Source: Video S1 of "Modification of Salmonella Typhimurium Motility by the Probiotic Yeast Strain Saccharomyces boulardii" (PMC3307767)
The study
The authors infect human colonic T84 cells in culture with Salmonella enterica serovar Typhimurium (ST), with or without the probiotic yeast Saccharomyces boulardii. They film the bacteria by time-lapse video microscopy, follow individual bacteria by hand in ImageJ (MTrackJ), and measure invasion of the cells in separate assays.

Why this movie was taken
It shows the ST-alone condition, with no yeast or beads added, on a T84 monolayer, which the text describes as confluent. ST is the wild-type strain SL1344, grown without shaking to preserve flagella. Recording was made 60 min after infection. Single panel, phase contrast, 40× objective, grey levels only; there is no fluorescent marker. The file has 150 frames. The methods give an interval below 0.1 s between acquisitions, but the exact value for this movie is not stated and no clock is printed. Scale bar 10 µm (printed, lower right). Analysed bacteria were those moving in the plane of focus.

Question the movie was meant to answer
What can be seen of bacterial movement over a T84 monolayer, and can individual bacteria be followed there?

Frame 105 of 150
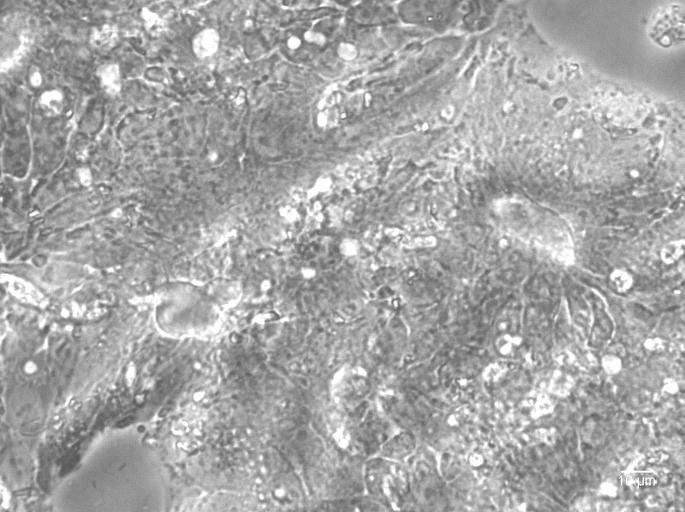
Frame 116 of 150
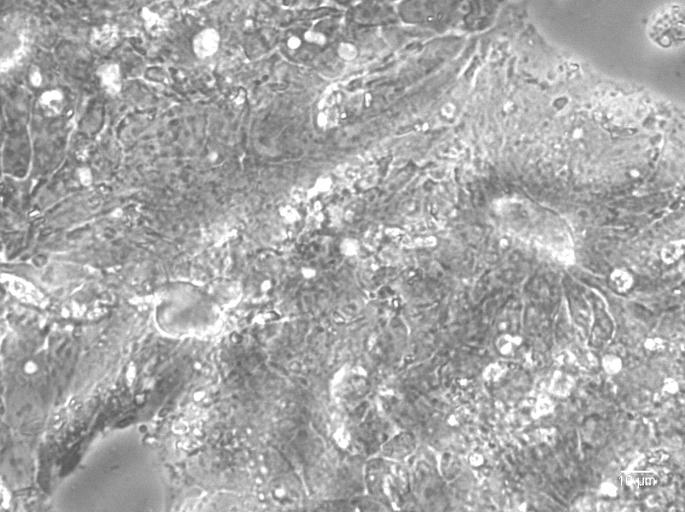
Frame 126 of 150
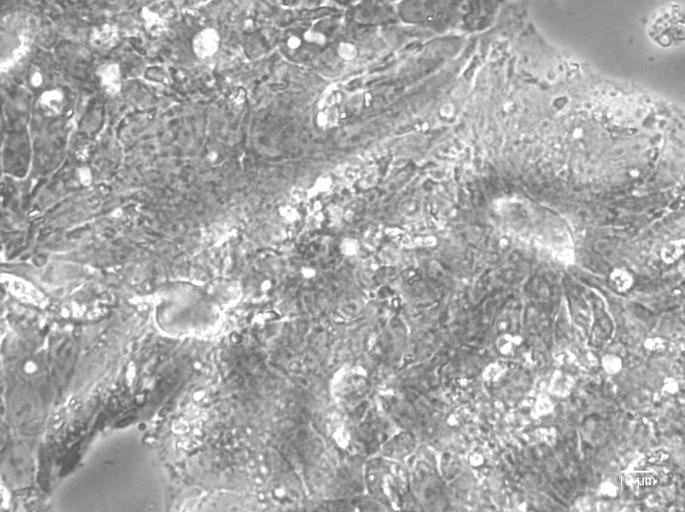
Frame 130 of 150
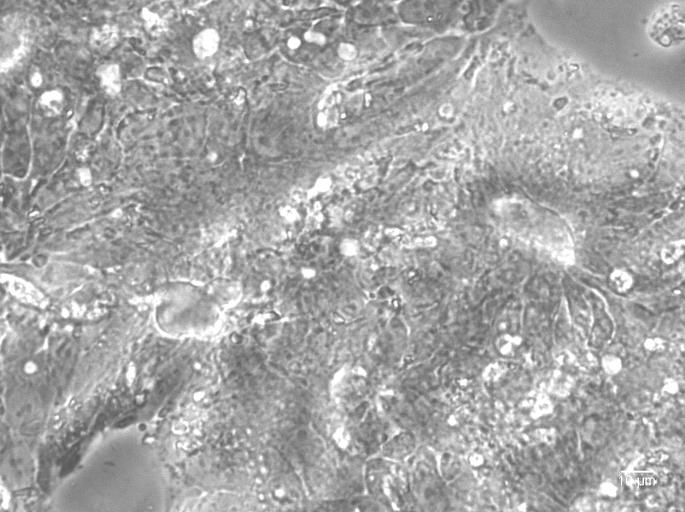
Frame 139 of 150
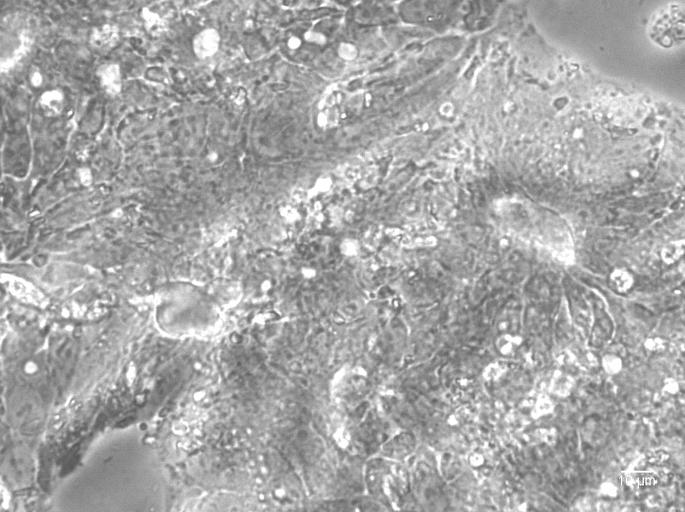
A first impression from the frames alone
A swimmer parks at a cell edge for about 17 intervals, then leaves at nearly full speed. Seen: one rod runs to the cell edge, halts at frame 113, holds within about 0.3 µm to frame 130, and at 131-133 crosses the gap at about 3 µm per frame. It leaves without a visible slow phase, which suggests the hold was released at once while the flagella were still working, or restarted within a frame. Known from other work: Salmonella scanning a cell layer makes reversible stops at obstacles before docking. Inference: a weak adhesive or steric hold, broken by a flagellar reversal. One event cannot give a rate.

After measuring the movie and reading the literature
A swimming Salmonella pauses at a cell's edge
In one event in one movie, a Salmonella swam along the rim of a human gut cell, stopped for 17 frame intervals, then left as fast as it had come in a new direction, which is the kind of short, reversible stop already described for this bacterium.

Not tested first: the cause of the stop. These files have no flagellar label, no adhesin or cheY mutant, no depth and no printed clock, and no repeat was verified in four other movies. The claim is therefore about one bacterium.

Salmonella reaching a cell layer does not simply hit and stick. It skims along surfaces, pauses where something is in the way, and often leaves again. The first reader picked out one such pause, and the pixels support it. A rod comes up through the lower gap, meets the edge of the dark granular cell, slides along it and stops in frame 113. For 17 intervals it barely moves: its centre varies by 0.24-0.30 px, at most 0.84 px (about 0.26 µm), and its long axis by 3.3 degrees. In frame 131 it is 12 px away and continues at 11-12 px per frame, about 3.4-3.7 µm, as fast as its final approach. The site is empty afterwards, so the rod did leave. A second rod nearby stays at the edge to the end, but it is separate. Two trackers picked the same hold without being pointed at it.

Some details change. The rod slides along the edge first and leaves around the top corner of the gap. Its path turns by 64-75 degrees, so simple backing out is unlikely, though head and tail cannot be told apart. While held, its body lies along its last step, and in the last frame it tilts by about 11 degrees. This suits a swimmer pressed against an obstacle and freed by a reorientation, but that is inference. Against a fixed trap, another rod slid over the same spot in frames 61-64 without stopping. Weak adhesion remains possible.

The strict search found no verified repeat, but saturated rims hide rods and 11 S6 hits were not viewed. A looser search gave false links even for the non-flagellated strain, so no rate can be given.

The source paper uses this movie only to say that tracking on confluent monolayers was not possible, and its text reports no pauses; Figs 2 and 5 were read by caption only. The behaviour was described elsewhere in the same year: Salmonella near HeLa cells or glass stops at obstacles for at least 0.3 s and then moves on, without needing type 1 fimbriae, the invasion secretion system or CheY. In E. coli in pores, labelled flagella come apart briefly before escape. The event is real, but it is one more example of a known behaviour and scores low.

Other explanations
1) Weak adhesion that releases at once. For: sub-pixel hold, single-interval release, and a rod that passed the same spot without stopping. Against: stop statistics did not depend on fim or T3SS-1 in PMC3406100. About 0.4, and it may act together with a steric stop; not separable here. 2) Release by flagellar reversal (backing out), the first reader's idea. For: known in jammed E. coli, even without motor switching. Against: the path turns 64-75 deg, not near 180; head and tail cannot be told apart, so not excluded. About 0.15 as the trigger. 3) Identity swap at frame 131 (the reader's own refuting condition). Against: the site empties in 131, a rod appears 12 px away in that frame, and no other rod was within reach in 130. About 0.03. 4) Static feature or image artefact. Against: the site is empty just before 113 and after 130, jitter <0.1 px, no repeated frames. About 0.01. 5) Motor stall and restart without contact. Nothing supports it; untestable. About 0.05.

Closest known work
Nearest: PMC3406100 (opened). Salmonella Typhimurium on HeLa cells and glass goes through landing, near-surface swimming, stopping (>=0.3 s) and take-off; 67% make one or more stops, often at obstacles; 45-70% of those stopping at glass beads swim on before the movie ends; stops do not depend on fim, T3SS-1 or CheY. Same: species, stop at an obstacle, resumption. Differs: HeLa not T84, rounded cells or beads rather than the rim of a gap. Left as new: only the body angle around one release, which I did not find in the passages read. PMC6502825 (opened in passages): E. coli trapped in pores keep their bundle and unbundle briefly before escape; different species and setting. PMC7326100 (opened in passages): jammed E. coli escape by reversal even without motor switching; here the turn is 64-75 deg. PMC8805028 (opened in passages): Salmonella on human gut epithelium swims steadily at 39 µm/s and rarely nears zero speed. PMC12442700, PMC5082759: seen in search only, not opened.

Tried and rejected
Same-pixel on/off detector: rejected because it missed the known S1 event and returned many texture, yeast and slow-drift hits. Looser tracker: 8/28/5/10 candidates in S1/S2/S5/S8; those viewed, apart from the target, were texture, clumps or false links, and it also fired in the non-flagellated strain, so no dwell-time rate is given. Passage in frames 61-64 over the same spot: a longer rod slides past without stopping, which counts against a fixed trap at that spot. The long-lived edge rod at (81,466) wobbles and does not leave; it is not the event (its angle SD of 64 deg in a check is inflated by 0/180 wrap-around and is not used).

